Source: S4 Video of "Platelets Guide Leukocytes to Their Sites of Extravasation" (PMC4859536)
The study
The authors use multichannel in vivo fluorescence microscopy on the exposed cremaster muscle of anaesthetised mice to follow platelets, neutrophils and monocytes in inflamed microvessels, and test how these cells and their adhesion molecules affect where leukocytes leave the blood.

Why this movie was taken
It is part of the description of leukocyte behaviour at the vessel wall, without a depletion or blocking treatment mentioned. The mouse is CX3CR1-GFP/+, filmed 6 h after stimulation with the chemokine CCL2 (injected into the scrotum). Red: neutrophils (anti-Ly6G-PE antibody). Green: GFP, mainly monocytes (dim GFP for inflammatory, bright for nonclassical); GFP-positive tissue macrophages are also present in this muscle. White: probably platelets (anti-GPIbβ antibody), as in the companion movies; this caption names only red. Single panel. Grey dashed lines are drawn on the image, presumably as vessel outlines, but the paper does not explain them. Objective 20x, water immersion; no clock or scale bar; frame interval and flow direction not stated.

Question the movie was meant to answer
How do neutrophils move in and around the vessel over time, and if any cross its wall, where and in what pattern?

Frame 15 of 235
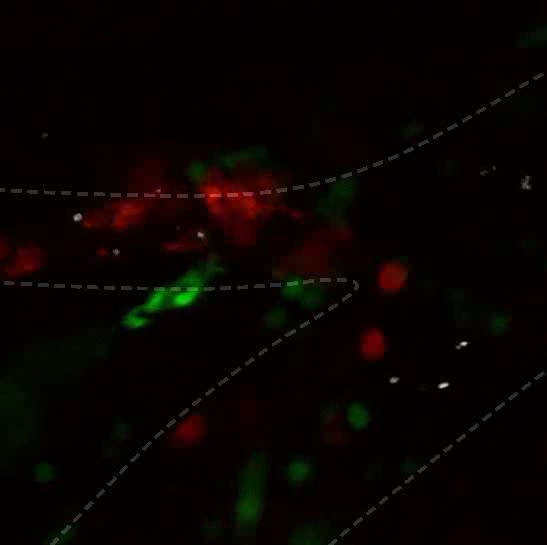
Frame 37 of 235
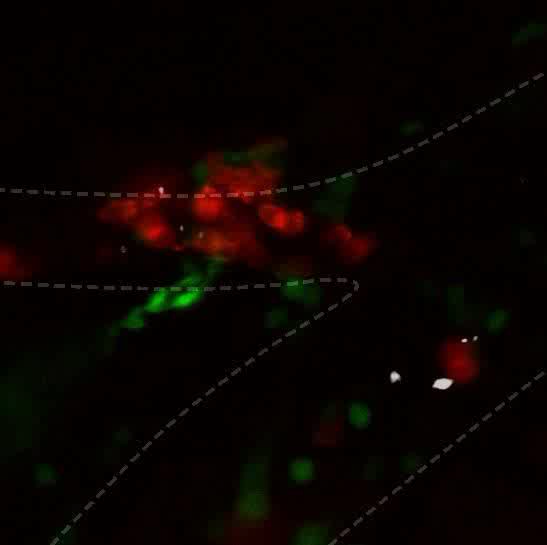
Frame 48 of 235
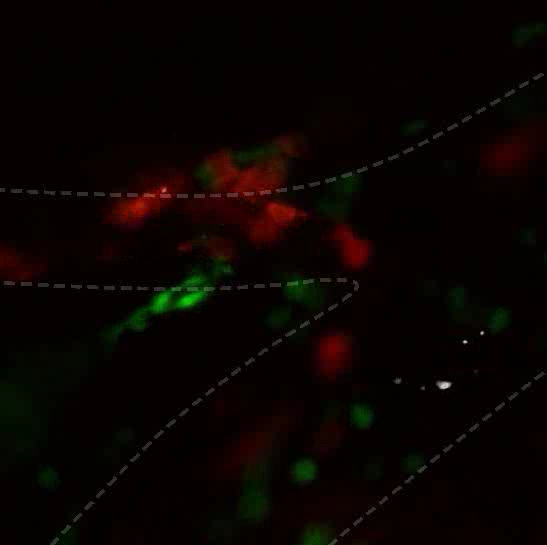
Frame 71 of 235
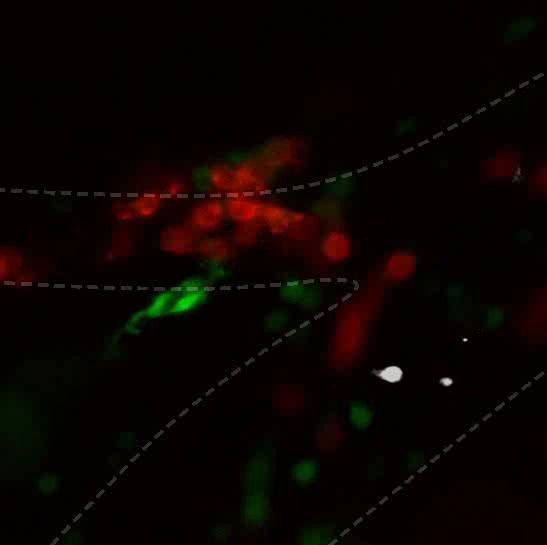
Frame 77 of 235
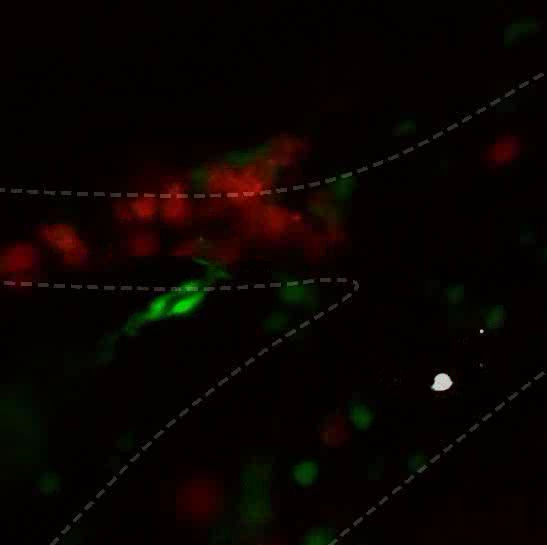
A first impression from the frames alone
Neutrophils shift across the wall as a group, then are added slowly at the same site. Seen: the Ly6G cluster is inside the outline at frame 1, straddles it at frames 14-15 and has a large part outside by frames 21-37. Notes measure a near threefold further gain outside from frame 37 to the end, all along the same stretch. Neighbouring wall with attached neutrophils gives no clear exit. Known: neutrophils in cremaster venules can use shared exit points. Inference: the first group may loosen a junction that later cells reuse. The early step is fast for several separate crossings, so co-ordinated exit is possible. Depth is unresolved and no single cell is followed through.

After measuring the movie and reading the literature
Neutrophils leave a vessel together, then trickle
At one site in one movie, a packed group of neutrophils moves outward across a short stretch of drawn vessel outline within about 20 frames, and more are added slowly there; this is the group exit that the authors made the movie to show.

First, what could not be tested: depth, which wall layer is crossed, and the path of any single cell. There is no endothelial label or z-stack, and imaging is epifluorescence at 0.5 NA. What follows is one burst at one site in one movie.

Neutrophils gather in a narrow venular branch and appear to leave through one short stretch of its upper wall. Red area outside the drawn outline goes from 2-4 pixels at frame 1 to about 1213 by frame 19, while the inner strip falls from 2006 to 688. Five of 29 wall columns take part in the burst, one from frame 9 and four from frames 14-15, so it is a close group move with one early part. Neighbouring wall to the right stays clear; the nearest left columns show partial, passing outside signal.

Nearby landmarks moved 0-6 pixels against 25-28 for the red front, so tissue shift is unlikely. Three results count against passage. Inside loss covers only about two thirds of outside gain; sharpness of a bright cell rises with the outside area in frames 1-25 (r 0.73), though it reverses later (r -0.59); and the outside front at the left edge later fell back inside. A focus effect therefore keeps about 20%.

After the burst, red outside grows slowly: 2.15-2.65 fold from frame 37 to the end, with a median gain of 2.3 units per 18 frames against 11.4 in the first 18. S2 does not repeat the burst: its gains and losses match in size and follow focus. S1 and S3 are too short.

The best explanation, about 70%, is that a cohort lodged at a favoured exit passes in quick succession and newcomers reuse it. Loosening of a junction by the first cells is untested; a pre-existing weak spot, platelets or a perivascular cell would look the same.

The source paper reports this. S4 is titled transmigration of neutrophils in groups; the text gives more than 90% of neutrophils in groups, and Fig 7B plots it. Figs 2, 3, 8 and S5 add no time course. The nearest other paper, PMC6456621, describes one neutrophil pausing over 20 minutes, then three leaving by the same outer hotspot in under 5. Priming of later cells is known in vitro, through adhesion.

What is left is an unclocked fast-then-slow curve at a single site, so I score it low.

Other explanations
1) Focus change showing an already-present outer layer, or cells in the lumen above or below focus. For: sharpness rises with the outside area in frames 1-25 (r 0.73) and S2 outside area follows focus. Against: the relation reverses later (r -0.59), inner red falls as outer rises, and the front advances smoothly by about 1.3 px per frame. About 20%. 
2) Tissue shift: landmarks 0-6 px against 25-28 px. About 5%. 
3) Version of the best explanation: the group had already crossed the endothelium and left together through an outer gap. PMC6456621 describes such a wait and release. No label here; about 40% within the best explanation. 
4) GFP-positive perivascular cells drawing neutrophils out, as a contributor: the stretch lies under a GFP bar, and the green/red ratio of the outer mass rises to 0.3, but overlap or monocytes following would do the same; other GFP-positive sites show no exit, and the paper finds macrophage number independent of vessel size. About 15%. 
5) Red brightening: rolling cells 64 at the start, 62 at the end. Rejected as a general cause.

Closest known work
Nearest: PMC6456621 (opened in passages): two-photon cremaster imaging; three or more neutrophils through one site is a hotspot, up to six through one; three leave one outer hotspot in <5 min after a first cell paused >20 min. Same idea with layers resolved; the only extra here is an unclocked fast-then-slow curve at one site. 
PMC4859536 (source, opened in passages): same movie, same claim, no time course. 
PMC10407253 (opened in passages): first neutrophils promote later ones at the same area in vitro through JNK1-MARCKSL1 filopodia and adhesion, not a loosened junction. 
PMC3448630 (opened in passages): larger pericyte gaps and low-matrix regions where neutrophils exit. 
PMC10378177 (opened in passages): vessel-associated macrophages form ICAM-1 hot spots in gut. 
PMC8437435, PMC9672103: abstract openings only.

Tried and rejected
Global registration suggested up to 13 px of drift, but it followed the bright GFP cell changing shape and position; nearer landmarks stay within 0-2 px over the burst. Template tracking missed several cells and was replaced. Checks stopped on script errors; front positions printed before the error in a check are used, the rest was rerun in checks. A general red gain change was rejected. Counting cells was impossible as outlines merge. S2 as a repeat of the burst was rejected: gains and losses are equal in size and follow focus.

